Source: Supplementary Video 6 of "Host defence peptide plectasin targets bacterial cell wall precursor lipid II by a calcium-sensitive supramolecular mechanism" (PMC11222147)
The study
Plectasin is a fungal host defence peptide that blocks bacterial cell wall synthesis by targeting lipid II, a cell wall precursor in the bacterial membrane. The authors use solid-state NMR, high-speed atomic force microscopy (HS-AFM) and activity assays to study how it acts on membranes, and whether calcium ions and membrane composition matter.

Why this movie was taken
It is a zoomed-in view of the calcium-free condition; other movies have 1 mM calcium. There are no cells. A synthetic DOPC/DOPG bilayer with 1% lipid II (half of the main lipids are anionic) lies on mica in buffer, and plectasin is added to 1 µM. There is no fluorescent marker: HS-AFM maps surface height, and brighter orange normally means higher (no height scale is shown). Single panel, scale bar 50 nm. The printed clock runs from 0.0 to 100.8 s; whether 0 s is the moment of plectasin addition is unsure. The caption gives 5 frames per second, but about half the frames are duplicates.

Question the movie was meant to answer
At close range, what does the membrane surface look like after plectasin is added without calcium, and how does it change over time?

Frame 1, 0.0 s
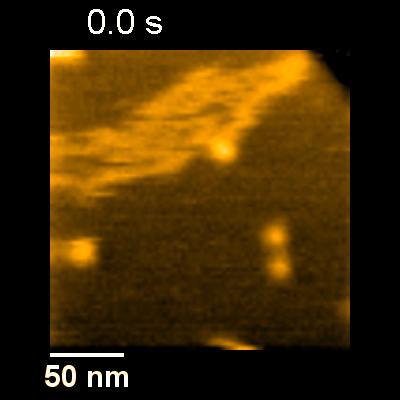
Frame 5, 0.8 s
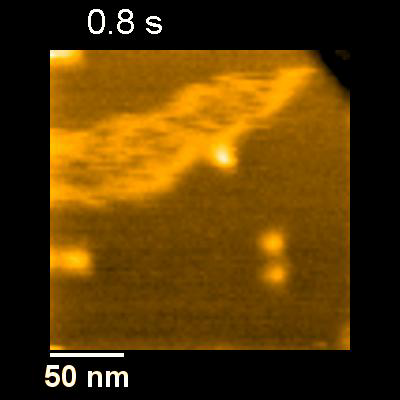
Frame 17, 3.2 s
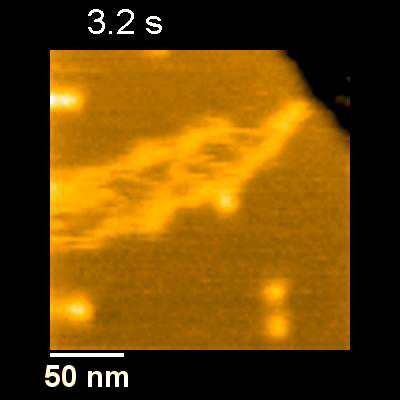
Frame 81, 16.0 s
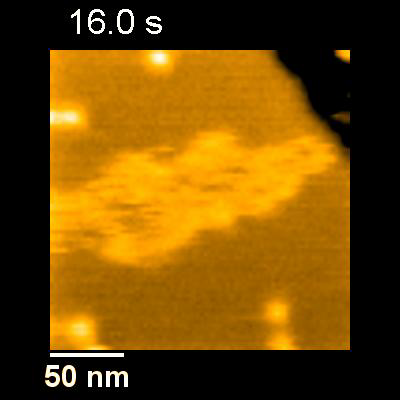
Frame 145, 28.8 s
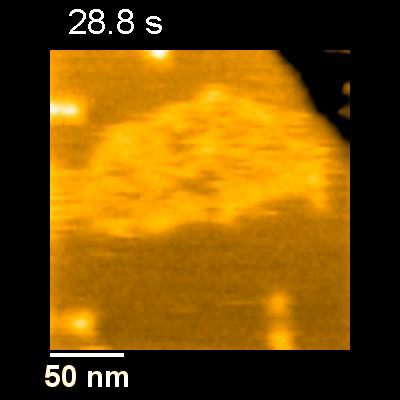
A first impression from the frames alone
The sheet may be too large for a compact one-to-one layer fed by local lipid II. Seen: the band becomes a nearly field-filling sheet about 200 nm across, with only fine slits. Known: the bilayer holds 1% lipid II, and a fluid lipid occupies roughly 0.7 nm². Inference: if lipid II is spread evenly between leaflets, one lies per roughly 70 nm² of the exposed leaflet, whereas a small folded peptide covers only a few nm². A compact one-to-one sheet would need lipid II gathered from about ten times its own area. Alternatives are a sparse layer of fast peptides that scans as continuous, or extra plectasin held by anionic DOPG or by peptide-peptide contacts. Each gives a different meaning to 'assembly' without calcium.

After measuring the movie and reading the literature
Plectasin layer outgrows its lipid II supply
In one wide movie a membrane made with only 1% of the target lipid becomes more than 99% covered by the antibiotic peptide layer within view, several times more than a tightly packed one-peptide-per-target layer should fill, but no movie counts molecules, so whether the layer is sparse, holds extra peptide or sits on an enriched membrane is untested.

No movie here counts molecules, and the tests that would settle the question (lipid II content of the patch, bound peptide per lipid II, a lipid II series) cannot be run from these files. What follows is an area argument.

Plectasin binds lipid II, a wall precursor making up 1% of these membranes. The first reader noted that the sheet looks too large for a packed layer with one lipid II per peptide. The sheet is as described: it grows from about 9,000 to 32,000 nm2 in a 203 nm field and is nearly continuous at the resolution of the tip. The zoom alone proves little, because lipid II could be gathered from outside it.

The wider movies say more. A packed 1:1 layer should cover 5-12% of the membrane, or at most about 25% if both leaflets contribute, using an assumed 4-8 nm2 per peptide. Three of four wide-field movies exceed that: Video 5 at over 99% of membrane in view for every threshold tried, Video 4 at roughly 63% before its boundary leaves, and Video 1 at 44%. Video 2, neutral lipid with calcium, goes against a general rule: it reaches 17% and could be fed by both leaflets. Video 1 is an edge view and may borrow lipid II from outside. Even Video 5 is not a closed island; the field cuts 22% of its outline before the layer spreads and more after.

The paper reports full coverage, a dense carpet with calcium, and one plectasin per lipid II by NMR, without comparing them in the passages I read. Two of its controls narrow the options. Without lipid II there is no sheet on either membrane. Coverage was partial at 300 nM and full at 400 nM peptide on the same sample. One figure pulls the other way: in vesicles plectasin gathers labelled lipid II into a few spots, so strong enrichment is real, though there it covers only small spots.

I conclude, for the two DOPC/DOPG movies only, that the layer is probably not a dense 1:1 array (about 75%). Lipid II may start a layer that recruits further peptide (about 40%), or sparse mobile complexes may scan as continuous (about 35%). The first fits the smooth calcium layer, the second the restless calcium-free one. Hidden lipid II enrichment stays open (about 18%).

The nearest other paper opened, on the plectasin derivative NZ2114 (PMC13139365), repeats the carpet description without this accounting in the passages returned. New here are only the budget and the measured coverages.

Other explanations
1. Sparse mobile 1:1 complexes with lipid between them, scanned as continuous (about 35%). For: seconds-scale reshaping and more texture than bare membrane without Ca2+; the authors call this state loosely packed. Against: 15N-13C contacts show plectasin molecules touching, in DOPC with 0.5% lipid II; a sparse layer should read lower; the Ca2+ layer is smooth.
2. Lipid II enriched in the exposed leaflet or drawn from unseen membrane (about 18%). For: lipid II gathers strongly in vesicles; 22-40% of the Video 5 outline is unseen; patch content was not measured in anything read. Against: about tenfold enrichment is needed for a fully covered leaflet, and pooling both leaflets gives only twofold.
3. Thickening or ordering of the bilayer triggered by few complexes, or imaging error (about 7%). For: plectasin changes lipid tail dynamics. Against: a 2 nm step is large for thickening, and both phases coexist in one frame, so display scaling cannot draw the boundary.
4. Local gathering in the zoom alone: possible for Video 6 by itself and for Video 1; not tested by either.
5. Bulk peptide limiting coverage at 1 µM is unlikely: 40 µl holds about 2.4e13 molecules, against about 3e11 for a dense layer on an assumed 2 mm2 (arithmetic).

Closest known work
PMC11222147 (source, opened): same movies, full coverage, equimolar complex and lipid II requirement. What is left as new is only the area budget and the measured coverages across movies.
PMC13139365 (NZ2114, 2026; opened by search terms): nearest other paper. AFM on DOPC/DOPG with 1% lipid II; says plectasin forms large carpets at low and high Ca2+; fits fluorescence assuming 1:1. No coverage-versus-lipid II accounting in the passages returned.
PMC9365693 (teixobactin, opened by search terms): lipid II-dependent fibrillar sheets at 1% lipid II; different peptide, and no budget in the passages returned.
PMC7725780 (daptomycin HS-AFM): seen in search only, not opened.
Searches in checks found no such comparison; the original clovibactin paper did not appear in the results.

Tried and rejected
DOPG alone holding the layer: rejected by lipid II-free DOPC/DOPG stills. DOPG as necessary for large sheets: not supported (Video 1 at 44%; DOPC with EDTA stills). Video 5 as a closed mass balance: rejected, because the field edge cuts 22% or more of the outline. Global three-class threshold for Video 5 failed from background tilt; replaced by a seeded bare-region measure and checked over thresholds. Coverage of Video 5 at 278 and 298 s was poorly segmented. First-pass sheet coverage was replaced by the core measure. Video 1 before about 900 s could not be segmented. Final Video 4 coverage could not be measured because no bare reference remains in view.

